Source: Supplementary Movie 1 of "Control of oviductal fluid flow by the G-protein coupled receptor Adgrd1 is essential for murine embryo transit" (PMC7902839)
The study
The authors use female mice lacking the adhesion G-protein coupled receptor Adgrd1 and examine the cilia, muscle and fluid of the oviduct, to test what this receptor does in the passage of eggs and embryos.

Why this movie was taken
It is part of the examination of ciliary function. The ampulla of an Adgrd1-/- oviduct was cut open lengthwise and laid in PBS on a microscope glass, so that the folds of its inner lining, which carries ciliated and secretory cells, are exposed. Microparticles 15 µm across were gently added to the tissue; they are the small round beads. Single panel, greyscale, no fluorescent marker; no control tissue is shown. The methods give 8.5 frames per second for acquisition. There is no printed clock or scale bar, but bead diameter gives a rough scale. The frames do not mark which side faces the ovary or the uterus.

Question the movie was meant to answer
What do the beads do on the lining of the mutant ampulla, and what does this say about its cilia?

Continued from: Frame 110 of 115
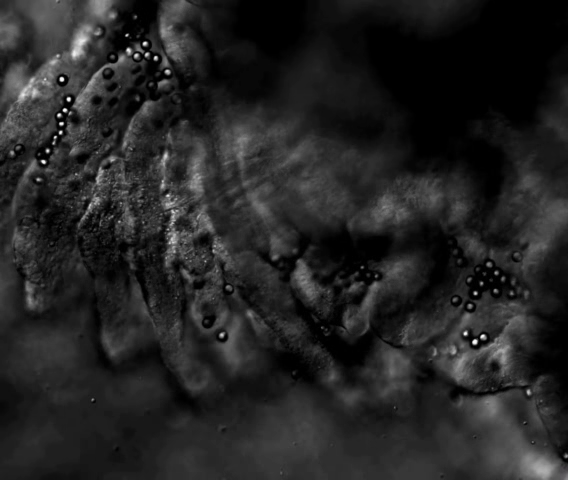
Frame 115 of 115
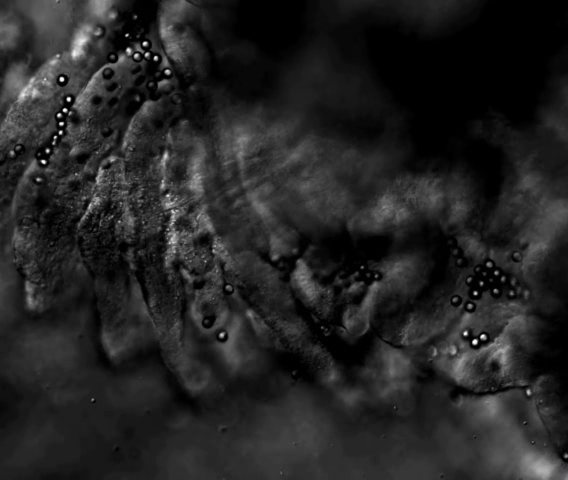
The Adgrd1-deficient lining shows no new change in these last frames. Every bead keeps its place, both those that had been travelling at the convergence and between the free ends and those parked in the groove file and large cluster, and the fine particles in the PBS are just as still. Loose beads and suspended particles would be unlikely to halt all at once if the cilia simply stopped, because weakening cilia would slow beads unevenly and leave some drift. This is therefore most likely one more set of repeated frames, as between earlier steps, and says nothing about ciliary arrest.

The conclusion from the preceding steps stands: beads kept moving along a consistent local heading over tissue that stayed put, most simply because cilia lacking Adgrd1 still beat together. Beat frequency, normal speed and direction relative to the uterus remain untested here.

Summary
The ampulla's mucosal folds carry ciliated cells, whose coordinated beat moves fluid and anything in it, and secretory cells. In this opened Adgrd1-/- ampulla, loose beads travelled along the folds from free ends toward convergence, from the first frames to frame 110 (12.8 s), while the tissue stayed put. One bead, first a blurred spot low on a central fold, can be followed for about twelve diameters (roughly 185 µm), and its path bends with the lining. The fastest beads crossed about two diameters per step (frames 68, 92 and 98; 7.9, 10.7 and 11.4 s); most others moved a quarter to one. Distant PBS particles drifted only about one to two diameters over the whole movie, whereas one that began just outside the free ends was drawn in by about seven, so bath drift alone is too slow.

Transport was patchy. Most beads in the groove file and large cluster stayed parked, though those at their ends crept by up to about two-thirds of a diameter. Outline changes were reversible, most probably from passing out-of-focus beads.

Times assume 8.5 frames per second, but movement came in single steps every six frames, so true speed is unknown. Taken at face value, typical steps of half to two diameters mean about 10 to 45 µm/s. The final stillness (frames 110 to 115) is probably repeated frames.

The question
The movie answers it partly. Beads clearly travel over the mutant lining with a sustained local heading (frames 26, 56, 86 and 110), neighbours move at very different rates (68, 92), and fluid is drawn in faster near the free ends than far from them. The split headings near the convergence (74, 86) also argue against simple drift or muscle carrying the tissue. The simplest reading is that cilia lacking Adgrd1 still beat together and move material.

That remains an inference: no cilium is resolved, a slow bath drift with brief surges exists (frames 14 and 62), and particles near the glass complicate the flow gradient. Without control tissue, reliable timing or an ovary–uterus marker, the movie cannot show normal beat frequency, speed or direction.

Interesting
1. Beads gather where the folds converge, roughly twice as many in frame 115 as in frame 1. Many are not trapped there: several cross it and move on into the dark cleft beyond, where bodies also build up. Converging ciliary streams that deliver faster than the exit clears, a narrow exit or sticky secretion could explain this. The accumulation is fairly certain, its cause unknown. Longer tracking in mutant and control tissue, with mucus staining, would help.

2. Headings differ between regions. Beads on an upper slope cross their neighbours' path at about 45° (frame 86). Three beads on the far folds creep roughly one diameter over the movie, at a steep angle to the distant particles' drift. This could reflect local ciliary polarity or flow steered by ridges; confidence is moderate. Flow maps combined with basal-foot orientation or Celsr1 staining could separate these, since basal feet point along the effective stroke and oviduct cells lacking Celsr1 lose their shared orientation [PMC9680496].

3. Some beads stay nearly fixed close to moving ones. One beside the central folds first creeps nearly two diameters (frames 8 to 62) and then almost stops (frames 68 to 115), as if captured. Such beads may mark adhesive glycoprotein or sparsely ciliated patches, or be wedged; confidence is low. Coated beads, followed by acetylated-tubulin and PAX8 staining of the same area, would test this.

